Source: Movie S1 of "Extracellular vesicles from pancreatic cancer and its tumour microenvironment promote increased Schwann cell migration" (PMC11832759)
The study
The authors isolate extracellular vesicles (EVs, nano-sized membrane-bound particles released by cells) from pancreatic cancer cells, stellate cells, patient tissues and plasma, and test how they affect Schwann cells, the supporting cells of peripheral nerves, in connection with nerve invasion by the tumour.

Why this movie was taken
It is a live-tracking test made before the functional assays. Cultured human Schwann cells (hSCs) were given EVs isolated from the human pancreatic cancer line Panc1. The EVs were labelled beforehand with PKH67, a green fluorescent dye, so green reports EV label; the cells themselves are not described as carrying a green marker. The red lines mark cell borders and are not described as a fluorescent stain. Single panel, imaged on an Operetta CLS high-content system. The paper gives the tracking as 15 h in the text and 16 h in the figure legend; frame interval and scale are not stated, and no clock or scale bar is visible in the two frames seen.

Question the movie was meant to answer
Do hSCs take up the labelled EVs, and does the amount or position of green signal in the cells change over time?

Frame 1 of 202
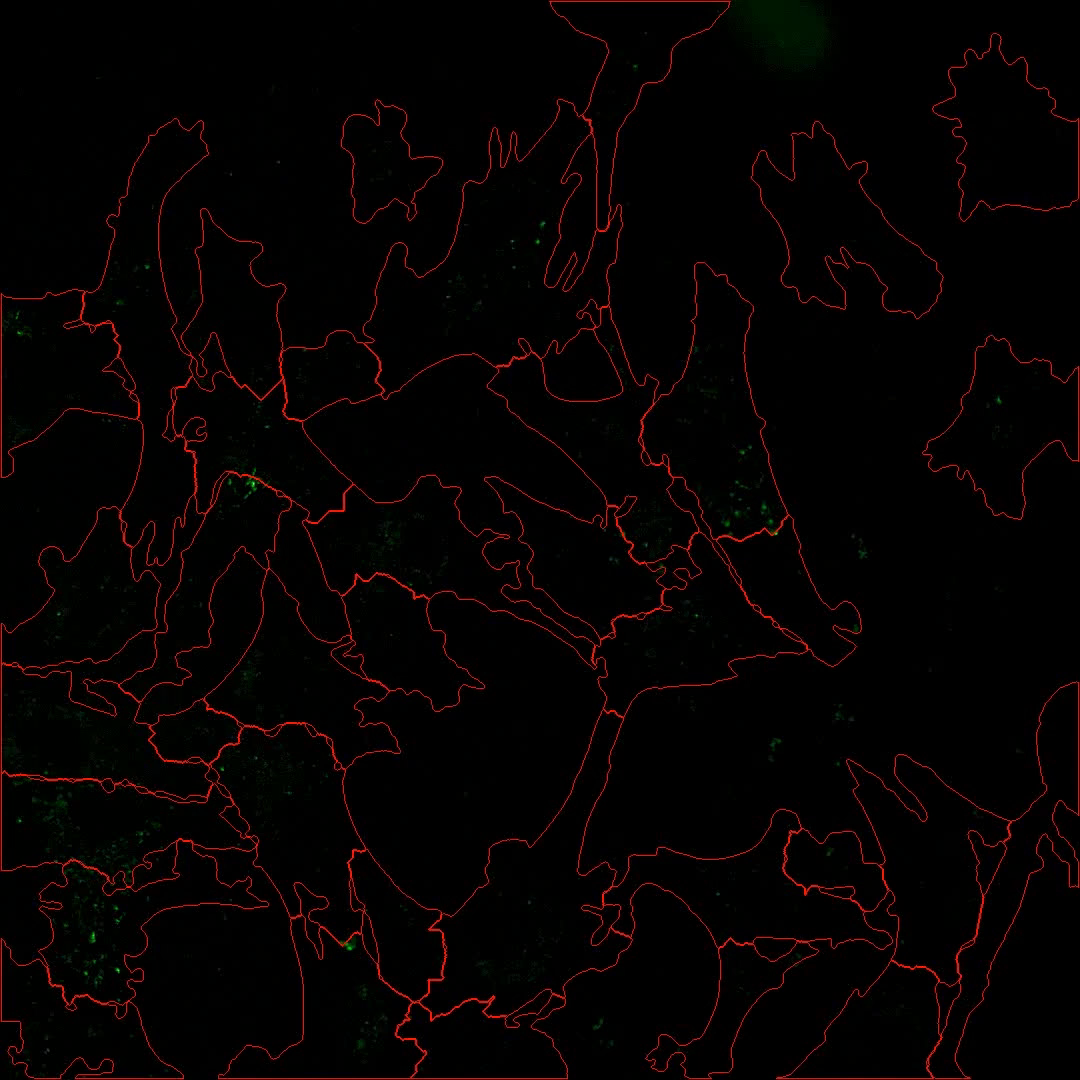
Human Schwann cells, the glia that ensheath and support peripheral axons, are being offered vesicles shed by Panc1 pancreatic cancer cells. After nerve injury, Schwann cells become migratory and engulf myelin debris; without axons in culture they often resemble that state. Here they form a subconfluent network of spread and elongated cells, many touching neighbours or extending processes into open space. In other cells, EVs bind the surface, enter mainly by endocytosis or macropinocytosis, and move through endosomes toward lysosomes near the nucleus. The movie asks whether Schwann cells do this with tumour EVs, and how the load builds or shifts.

At this first time point the load is low and uneven. PKH67 marks sparse, mostly dim puncta: one cell at the lower left and one right of centre hold many, while numerous neighbours have almost none. A single EV is below optical resolution, so the brighter puncta are probably clusters or vesicle-filled endosomes, though PKH dyes can also form EV-like aggregates. Some cells have therefore already captured label, but flat outlines cannot separate internalised from surface-bound EVs. A few puncta lie outside any outline, perhaps stuck to the substrate or in unsegmented cells. Because the delay since EV addition is unknown, this may not be a true zero.

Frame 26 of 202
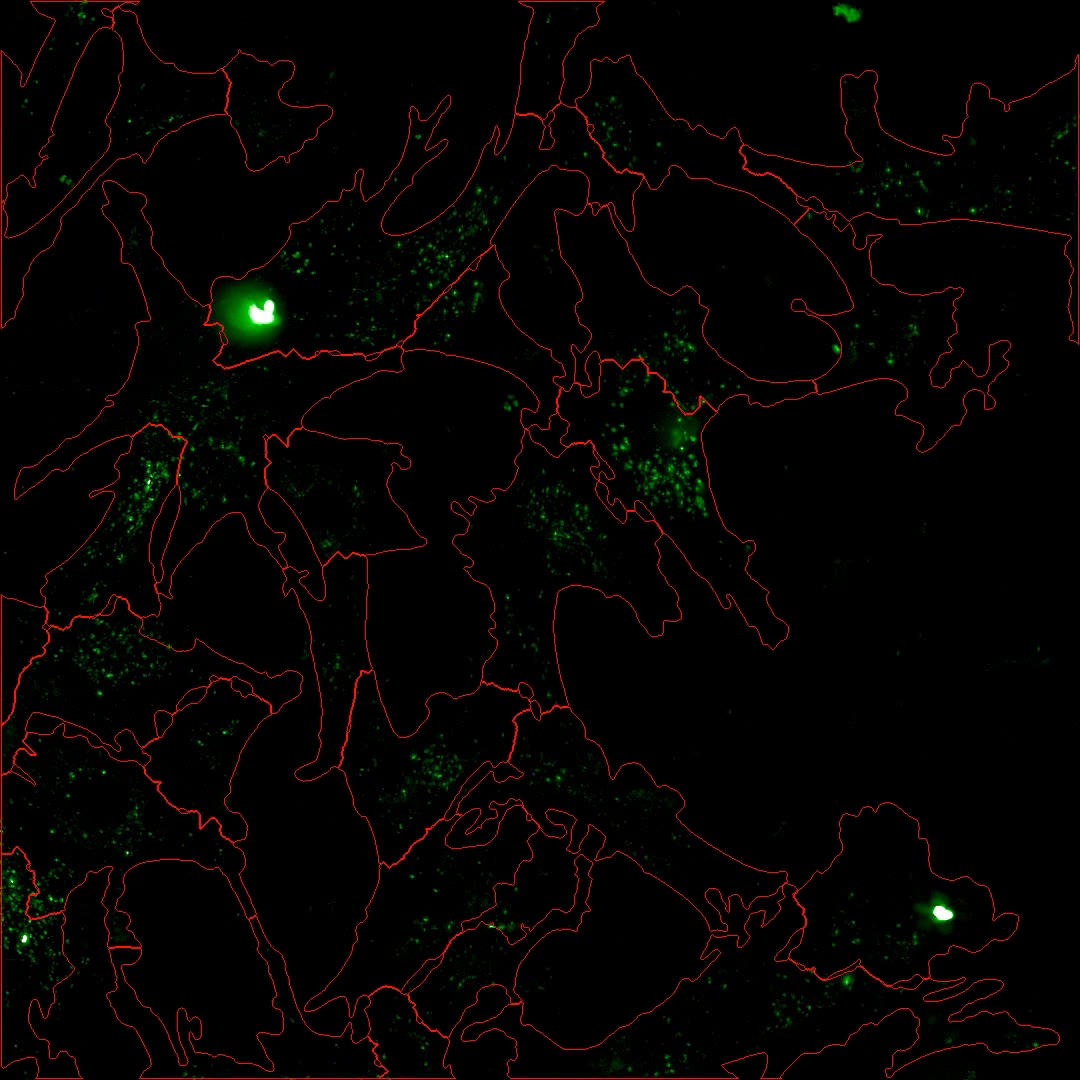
The Schwann cells are accumulating tumour EV label, and capture has spread from a few cells to most of the network. PKH67 puncta are now more numerous and brighter, with dozens in many cells, while the open ground between cells stays nearly bare. That contrast argues against vesicles simply settling everywhere and favours capture by the cells, probably by endocytosis. Puncta crowd into the broad cell bodies and thin out in the slender processes. The cell right of centre holds especially large, dense ones, as expected if endosomes are fusing and moving inward, though no nuclear or lysosomal marker confirms this. Loading remains unequal between neighbours.

The cells also reshape and shift as they load, so motility continues, although redrawn borders make individual identities uncertain.

The few huge, haloed bodies are far larger than endosomes and do not persist in place. They are probably dye or EV aggregates, or labelled debris or dead cells lying above the layer, and should not be counted as uptake.

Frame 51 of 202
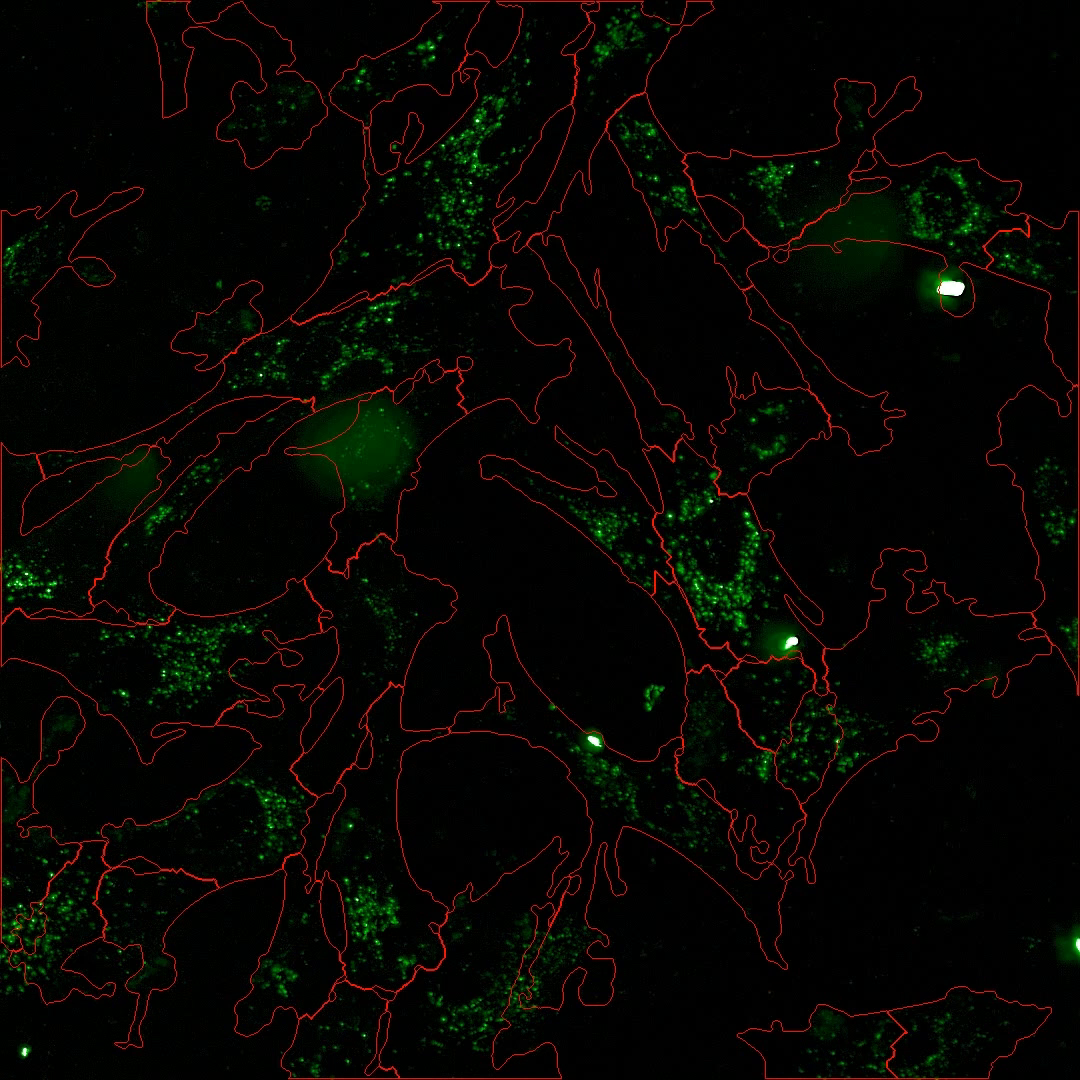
The Schwann cells keep loading tumour EV label and now hold much of it around what are probably their nuclei. Nearly every cell body carries PKH67 puncta, more and brighter than before. In the heavily loaded cell right of centre, and in another near the upper right, puncta ring a dark oval, presumably the nucleus, though it is unstained. Surface-bound vesicles should also lie over the nucleus, so these rings strengthen the case for internalisation, although label on top of a tall nucleus could be out of focus. In other cells, dynein hauls endosomes along microtubules toward this region, where they mature and fuse with lysosomes; that probably happens here. PKH67 follows membrane lipid, so it can outlast the vesicle and cannot show whether cargo survives.

Slender processes remain sparsely labelled, and the network has rearranged. The broad hazes are probably out-of-focus floating material, and the isolated cluster in open ground may belong to an unsegmented cell; neither is clear uptake.

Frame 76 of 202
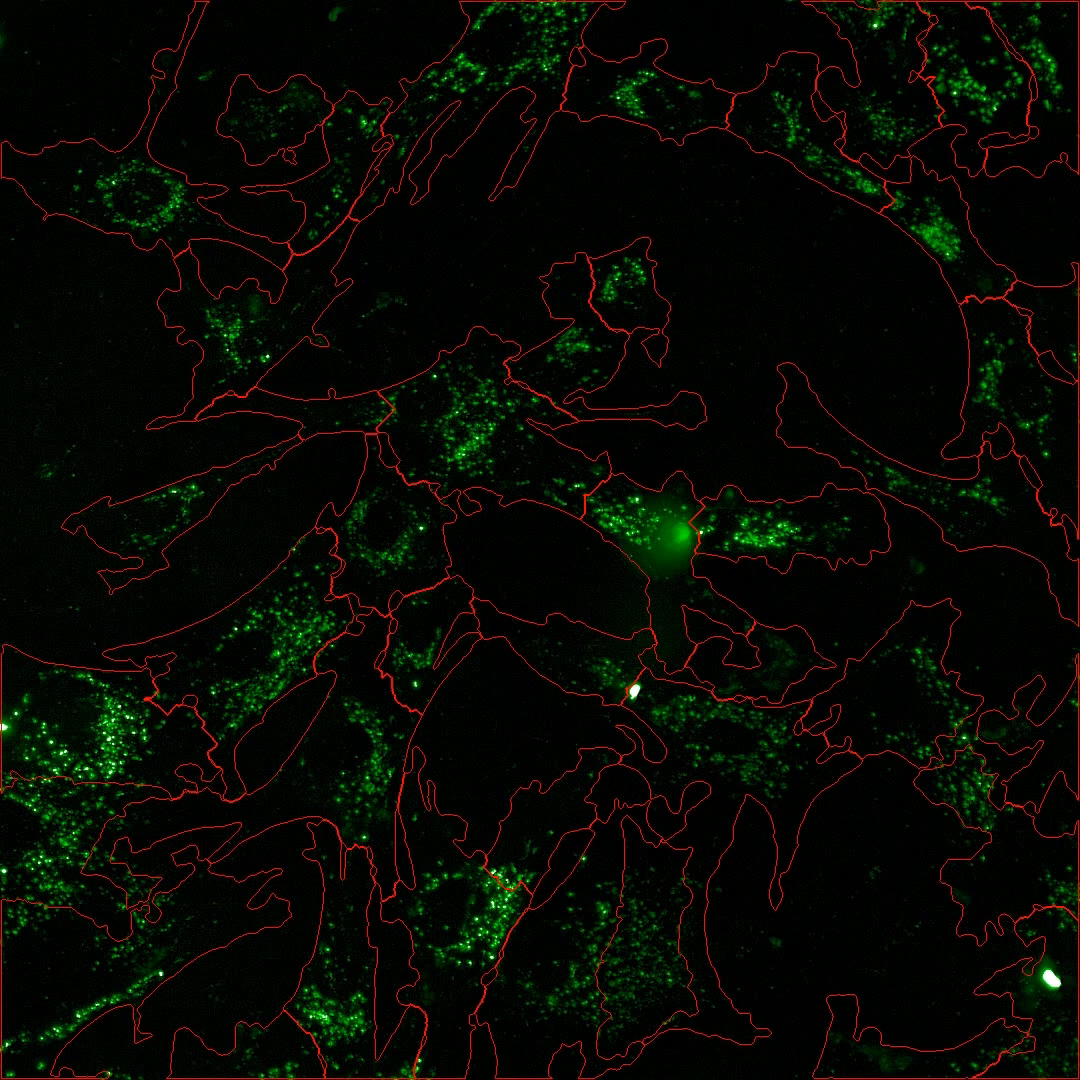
The Schwann cells keep adding to an EV load that is now close to universal, and more of them gather it around the presumed nucleus. PKH67 puncta ring dark ovals in cells at the upper left, left of centre and lower centre. In the lower-centre cell and another at the left edge, the brightest puncta crowd one side, as expected if endosomes converge on a microtubule-organising centre beside the nucleus, though none is marked. One slender process at the lower left now carries a row of puncta, perhaps vesicles travelling along microtubules, so processes are not always poorly loaded.

The network has also reorganised into cells arching around a wide gap. Two loaded cells lie near where the ringed cell right of centre had been; migration or division could explain this, because the movie advances in coarse jumps between held images, which are not biological pauses. The huge bright body at the upper right, after shifting and enlarging, has gone, supporting loose material rather than uptake.

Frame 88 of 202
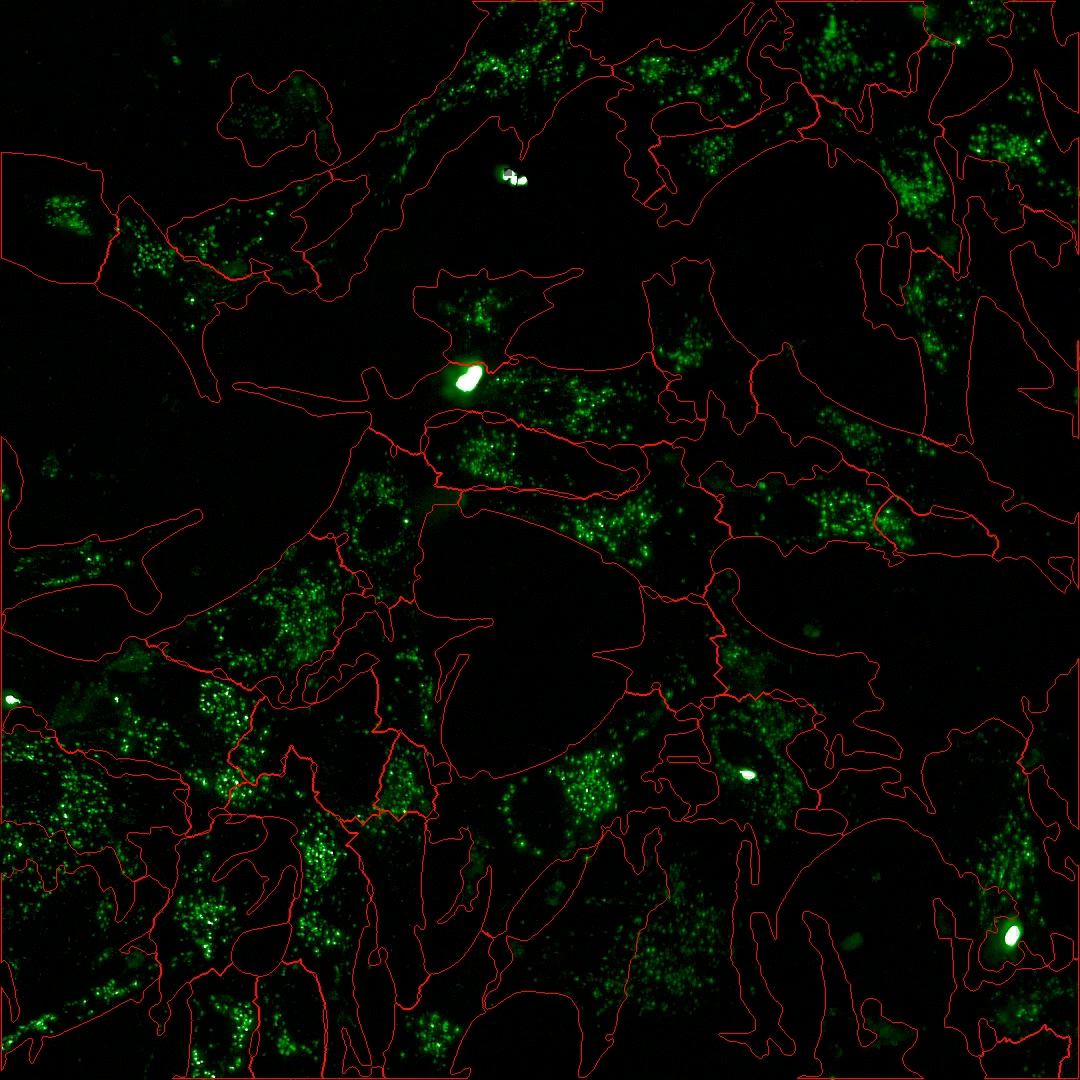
The Schwann cells now change more in position than in load: they keep their EV label bundled in the cell body while they crawl. Punctate PKH67 signal looks roughly as abundant as before, so net uptake may be slowing, though only quantification could show that.

Two small cells had projected into the wide gap. A cell with a broad, nearly puncta-free front now reaches into it, its label held further back. Thin lamellipodia, packed with actin, usually exclude endosomes, which probably explains the empty front. The ringed cell left of centre and its lower-left neighbour stay near their earlier places and keep puncta beside the same dark ovals, so perinuclear storage persists. A lower-centre cell has the same one-sided cluster, but it may be the earlier cell, migrated upward, or another one.

The slender lower-left process still holds its row of puncta, so label can linger there; transport along it remains unproven. New very bright bodies, one in open ground, again suggest loose material.

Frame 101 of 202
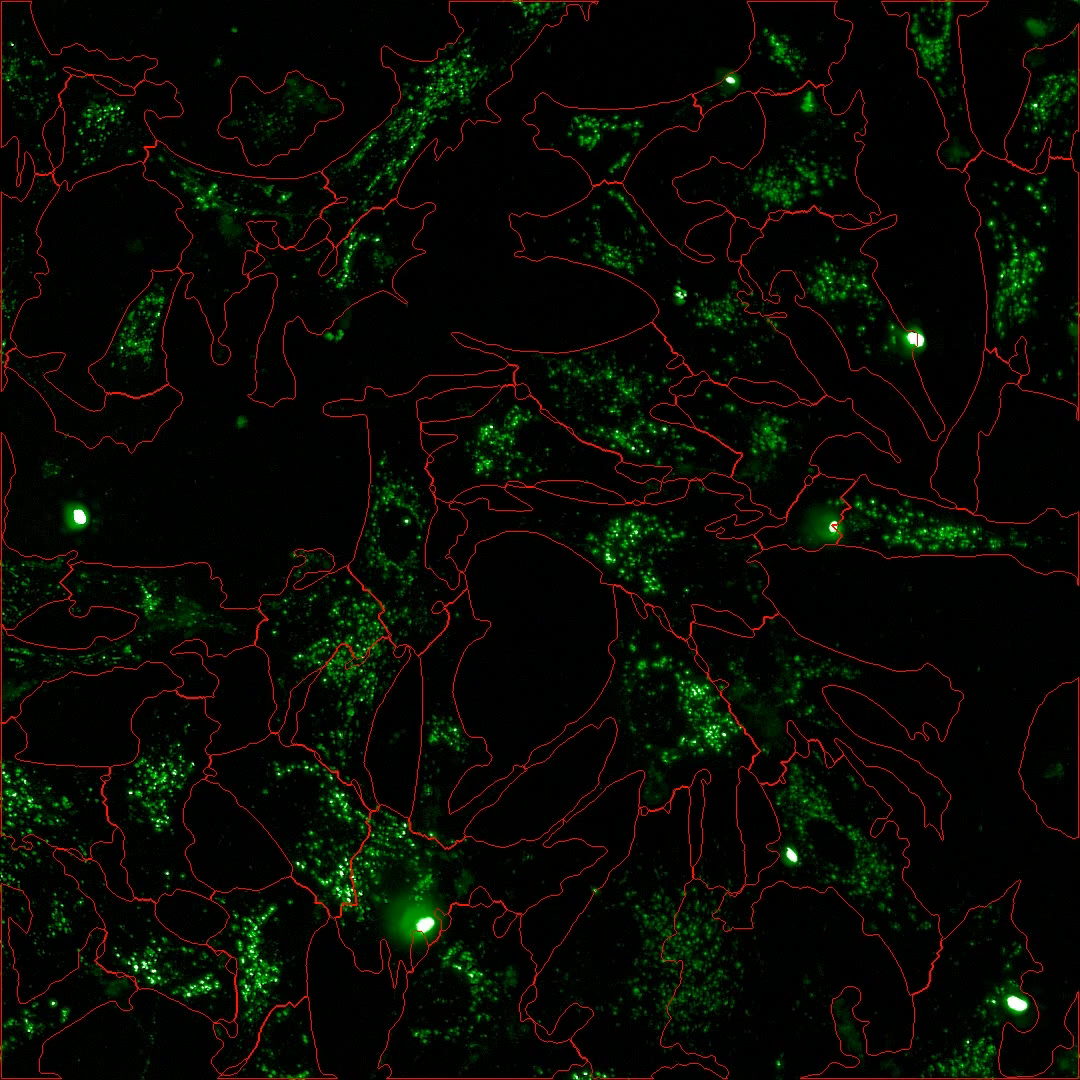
The Schwann cells keep their EV label as they migrate, carrying nearly all of the store along. The ringed cell in the lower right appears to have moved outward, with puncta still surrounding its dark, presumably nuclear, oval. The lower-centre cell with the one-sided cluster has probably moved up and rightward beside the gap, keeping that asymmetry. This fits endosomes held near the nucleus by microtubules and dynein, although coarse time steps leave identities uncertain. Loading has not stopped: summed over the field, punctate PKH67 signal is up by about a fifth and puncta by about a tenth since frame 88. Further uptake is the likeliest reason, although cells entering the field could add some.

Cell shape also appears to organise the store: puncta lie along the long axis of slender cells at the top and right, but spread more evenly in the broad lower-centre cell. Borders now cut through continuous puncta clouds, so overlap or segmentation error could distort per-cell counts.

One very bright body may have travelled with the lower-right cell, so not all such bodies need be loose; some may be attached or engulfed.

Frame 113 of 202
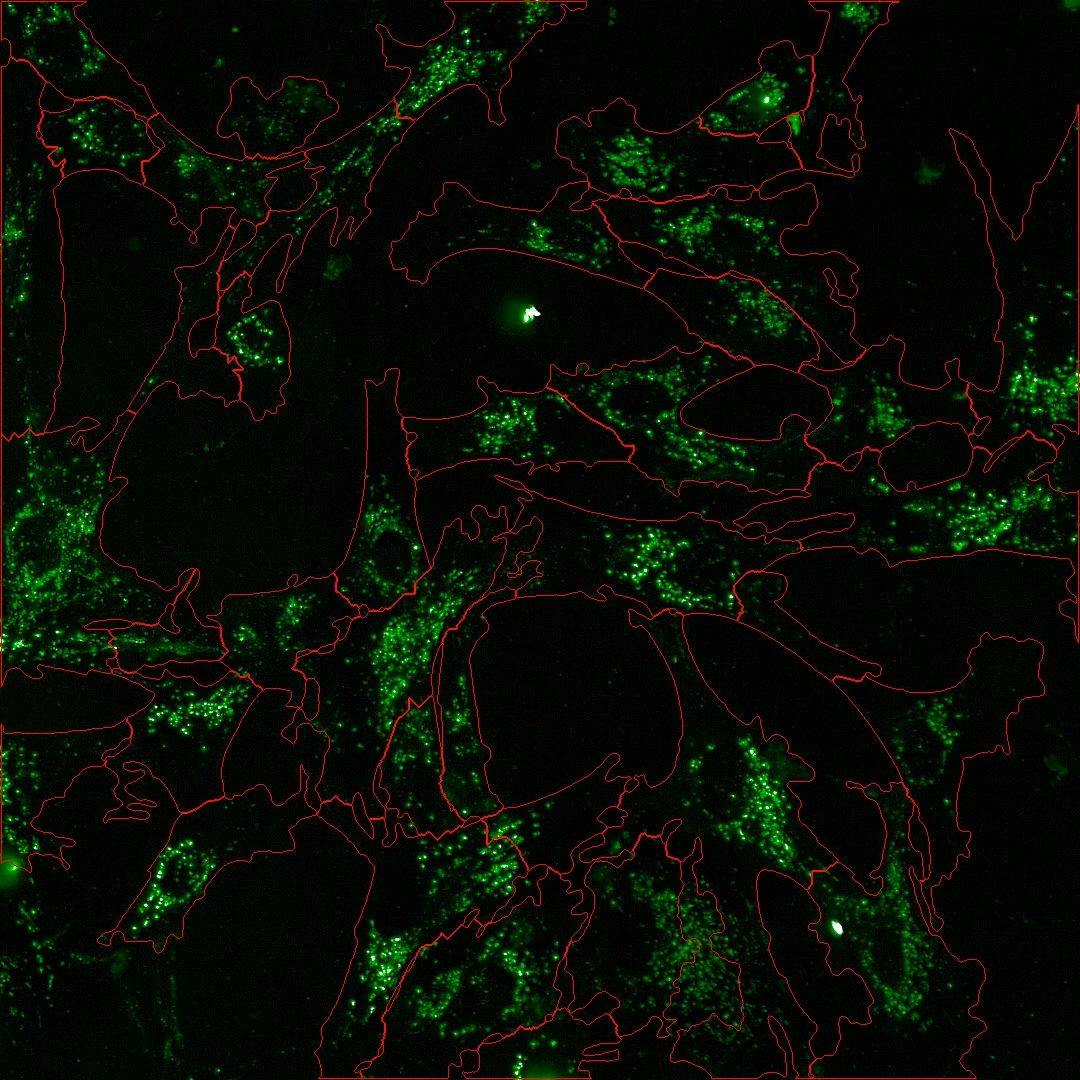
The Schwann cells go on gaining EV label modestly while the network rearranges, and each cell's PKH67 store follows its body. Field-wide punctate signal is up by about a tenth, but traffic across the field edges complicates that: a heavily loaded mass now fills ground at the left edge that was nearly bare, most simply explained by loaded cells crawling in, while the lower-left and upper-right areas hold less. Left of centre, the ringed cell keeps its puncta around the same dark oval, while its neighbour seems to have narrowed and drawn a diffuse cloud into a dense band, so brighter local signal need not mean new uptake. The broad lower-centre cell stays put with its puncta still dispersed, so tight perinuclear gathering is not universal.

In the lower-right cell, the ring and a very bright body have shifted outward together again, strengthening the case that this body is attached or engulfed; others vanished.

Faint puncta and streaks lie outside any outline at the lower left. They probably mark a thin unsegmented cell, but residue left by departing cells is possible.

